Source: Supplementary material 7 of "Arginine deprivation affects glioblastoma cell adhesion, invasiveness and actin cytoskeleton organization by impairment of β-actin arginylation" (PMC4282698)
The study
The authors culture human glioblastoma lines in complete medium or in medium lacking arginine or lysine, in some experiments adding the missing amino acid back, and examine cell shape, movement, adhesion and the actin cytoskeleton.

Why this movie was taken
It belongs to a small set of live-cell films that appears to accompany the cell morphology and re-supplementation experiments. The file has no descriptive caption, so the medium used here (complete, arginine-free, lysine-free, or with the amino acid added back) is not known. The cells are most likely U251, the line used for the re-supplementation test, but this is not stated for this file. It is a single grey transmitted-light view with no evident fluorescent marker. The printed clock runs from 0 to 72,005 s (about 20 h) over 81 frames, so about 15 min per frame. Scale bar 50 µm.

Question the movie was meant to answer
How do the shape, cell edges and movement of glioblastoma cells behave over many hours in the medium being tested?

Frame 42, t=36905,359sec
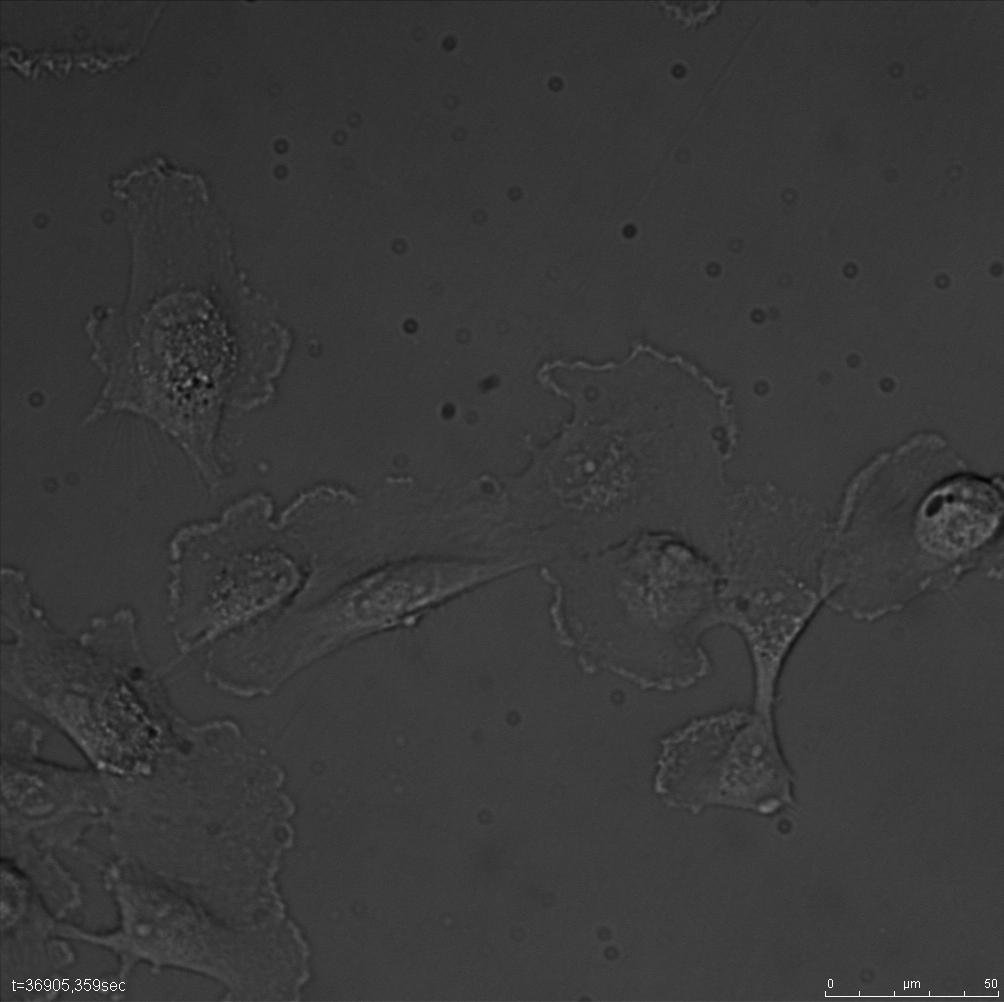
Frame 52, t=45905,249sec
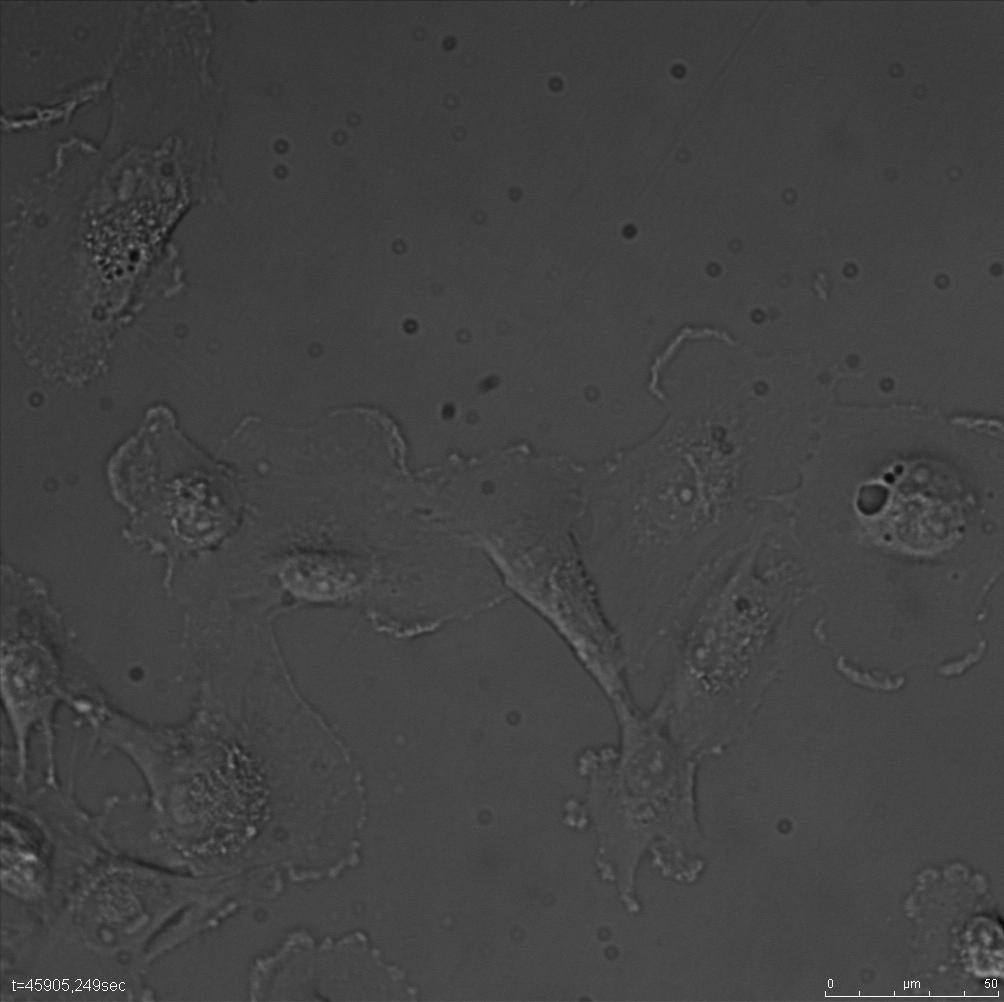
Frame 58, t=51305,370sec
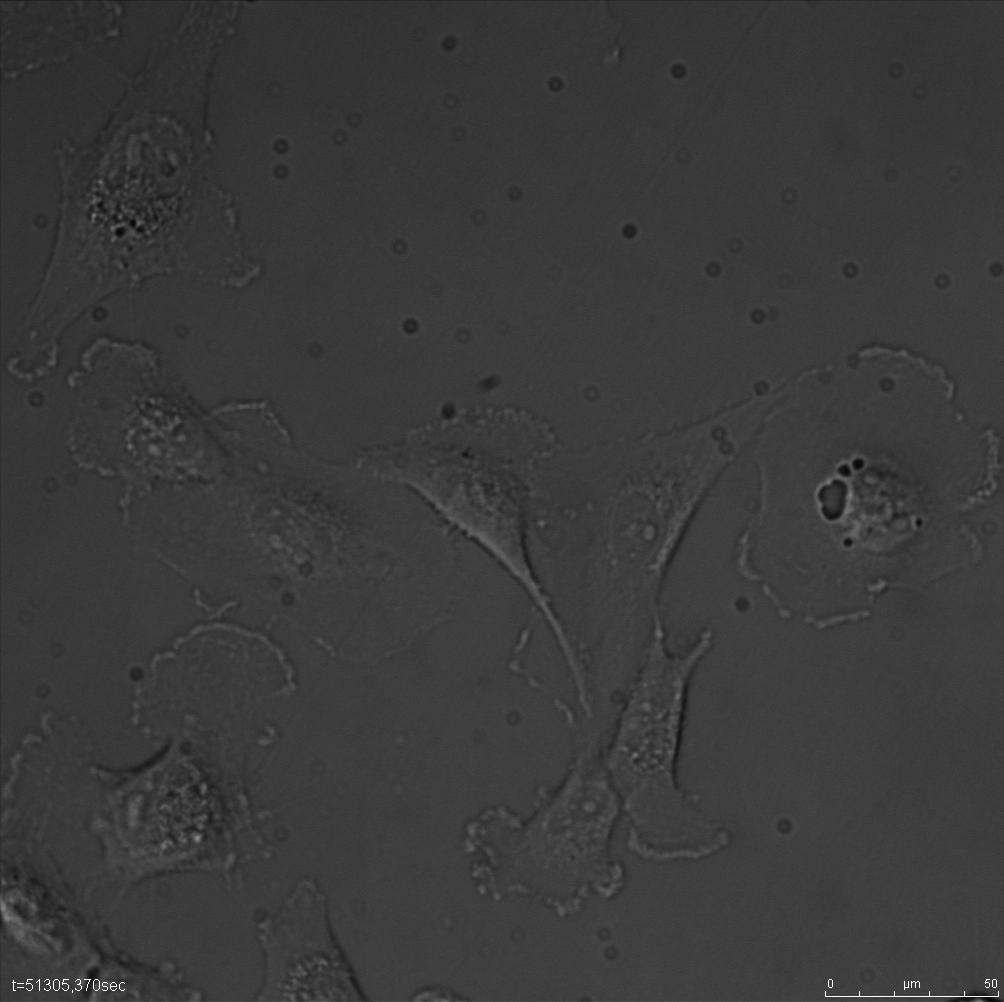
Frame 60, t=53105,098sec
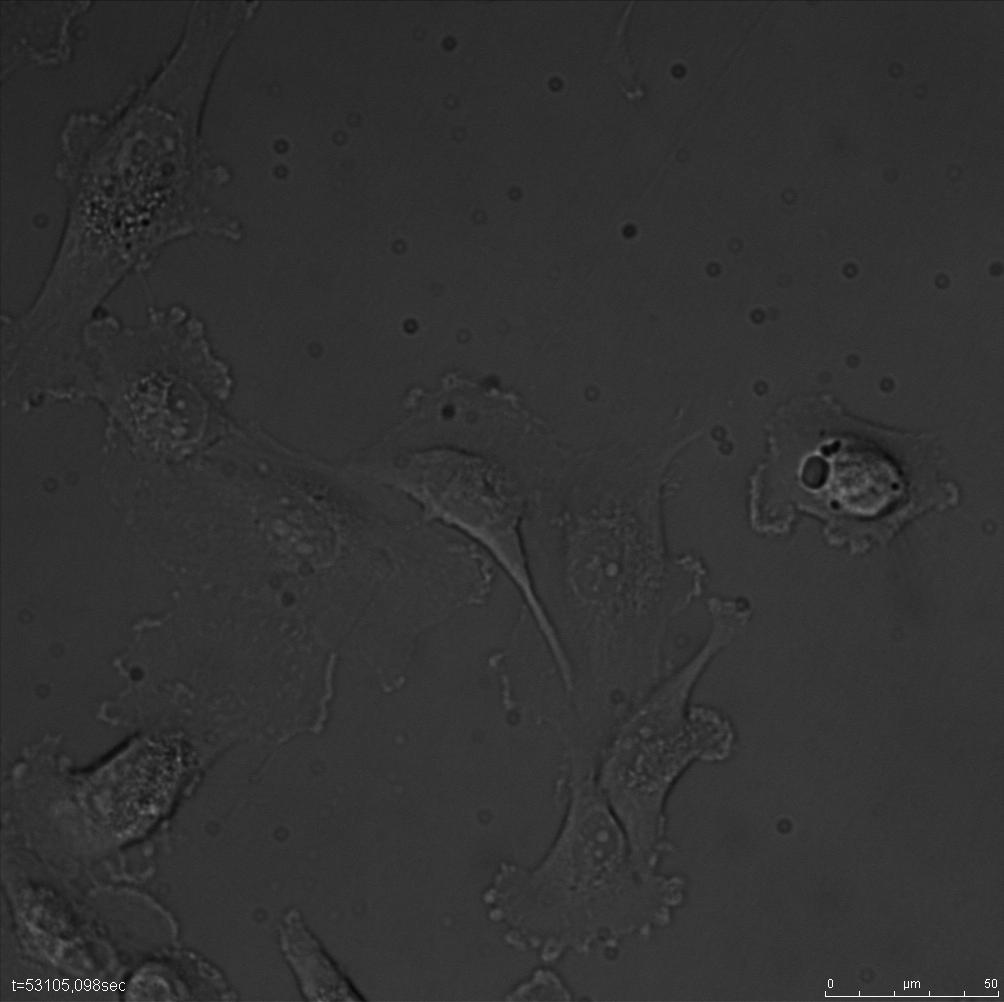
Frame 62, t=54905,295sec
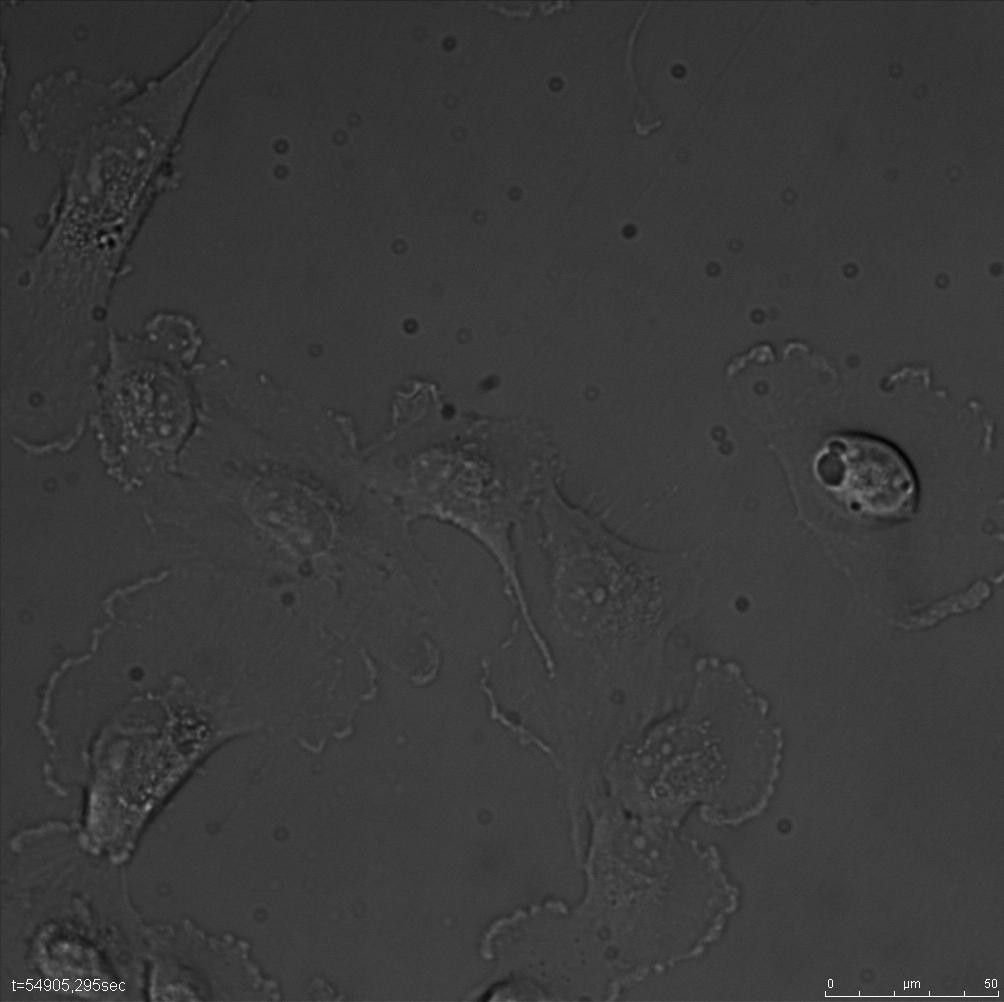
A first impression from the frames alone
A large vacuole grows for hours in a cell that keeps ruffling and re-spreading. Seen: the largest lucent vacuole is small when the body enters view and dominates one side of the body at the end. The notes' estimates are about 30 µm² near 10.5 h, 65 at 12.75 h, 100 at 17.5 h and 200 at 20 h. Growth continues through repeated rounding and flattening, so cell thickness alone does not explain it. The cell still ruffles and adheres at 20 h. Nothing in the background predicts this. Known: macropinosome fusion, endolysosomal swelling, methuosis-like vacuolisation and engulfment of another cell can all give large lucent vacuoles. Inference: a slow failure of membrane or fluid export is compatible with intact actin function, and it might be an early stress phenotype if the medium is depleted. It is one cell, and the medium is unknown.

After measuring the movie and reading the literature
Fluid vacuoles swell in one crawling tumour cell
In one of roughly a dozen glioblastoma cells in view, a clear bubble grows about sevenfold in area over ten hours while the cell keeps spreading and ruffling; what the bubble is and what causes it were not tested.

Untested first: no tracer, membrane label, inhibitor, z-stack or medium label is available, so the vacuoles' origin, true volume and cause cannot be settled. What follows as seen comes from 1 cell among about 11-13 in view at the end of the film.

This cell enters on the right with a small clear vacuole at the edge of its body. The vacuole's area rises from about 28-32 µm² to 216 µm² over 10 h, as the first reader said. Growth is uneven: 16 µm²/h until about 13 h, none until about 16 h, then 31 µm²/h. Area drops each time the body rounds up, so shape matters; but the rounded frames, compared only with each other, also rise, from 32 to 89 µm².

Two neighbours also enlarge overall. The upper probably arose when two small vacuoles met in frames 60-64, the only likely coalescence seen, and reached 64 µm² with a dip at frame 69. The lower went from 7 to about 32 µm², then levelled off. The interior is close to background brightness in most measured frames but not all. The cell still ruffles and spreads in the last frames.

My best inference is endocytic vacuoles that swell and sometimes merge; lysosomal swelling is the main rival. The reader's points that flattening alone does not explain the growth, and that actin-driven ruffling goes on, are supported. The proposed failure of export cannot be separated from greater intake. A link to depleted medium is untested, and the other cells in this field lack large vacuoles.

In supplement 3, 1 of roughly 20 cells holds a vacuole of about 24-41 µm² for over 20 frames and then loses it. In supplement 4, none of roughly 12 cells shows one in sampled frames. Cell counts are by eye.

The source paper's searched text does not mention vacuoles. Figs 1, 2, 3, 5 and Supplement 6 do not plot them; Fig. 3 live insets are too coarse to judge. The Word supplements could not be read.

The nearest paper opened, PMC3118192, shows drug-driven, fusing macropinosome vacuoles in U251 that can reverse. What is left is slow growth in one attached, ruffling cell with no known vacuole-inducing drug: real, but a modest new case of a known kind. Counting vacuolated cells per medium, with dextran and LAMP1, would be the next step.

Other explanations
1. Lysosomal or PIKfyve-type swelling without extra drinking, about 22%. For: several vacuoles enlarge at the same edge of the body. Against: nothing decisive; needs LAMP1 and inhibitor tests.
2. Engulfed cell or emptied engulfment vacuole, about 5%. For: one large side vacuole. Against: no inner cell in frames 40-81, several vacuoles starting small; earlier history is off-field.
3. Flattening or focus alone, about 3%. For: area dips on rounding. Against: rounded frames compared with each other still rise.
4. Gap in the cell or fluid trapped beneath it, about 3%. For: near-background interior. Against: closed rim, carried with the moving body for 10 h.
5. Lipid droplet, about 2%. Against: contrast opposite to nucleoli, polygonal outline.
Causes, not scored: amino-acid or medium stress cannot be tested (medium unknown; about 10-12 other cells in the field lack such vacuoles, which counts against a strong field-wide effect). Early methuosis cannot be tested: the film ends with the cell still spread and ruffling.

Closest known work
Nearest: PMC3118192 (opened): U251 given MIPP form macropinosomes that fuse into large clear vacuoles; with a low dose of a related compound most vacuoles are gone by 24 h. Same: probable line, clear vacuoles, fusion, reversibility. Differs: drug-driven, within minutes to hours, many cells, traced with dye. Left as new: slow growth in 1 attached, ruffling cell with no known vacuole-inducing drug, origin unproven.
PMC4329815 (opened): review of Ras- or drug-driven methuosis; says osmotic swelling is not excluded. Differs: trigger and death.
PMC10995506 (opened): ATR inhibition or knockdown gives large vacuoles, many dextran-positive, in glioblastoma lines. Differs: treated, migration reduced.
PMC11542918 (opened): giant vacuoles in detached, actin-disrupted mammary cells, lost on reattachment. Differs: adherent cells there do not form them.
PMC13500832 (opened): PI3K inhibitor plus serum starvation gives lethal vacuoles in other cancer lines.
PMC7600648 (opened): arginine deprivation plus canavanine in U251/U87; no match for vacuol.
PMC10803372 and PMC10669708 (abstracts only): reversible PIKfyve-related vacuolation; persistent vacuole after cell engulfment.

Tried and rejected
Vacuole-to-body area ratio: body outlines failed in several frames, so none is reported. Automatic listing of all vacuoles added false objects and missed real ones in several frames; only visually correct outlines are quoted. Dot inside as cargo: matches a fixed fleck at frame 80; frames 76 and 77 were uninformative. Automatic trace in supplement 3 jumps to other granules in several frames; only values at the vacuole's position are used. A single 4.1 h doubling time is dropped because growth came in phases.

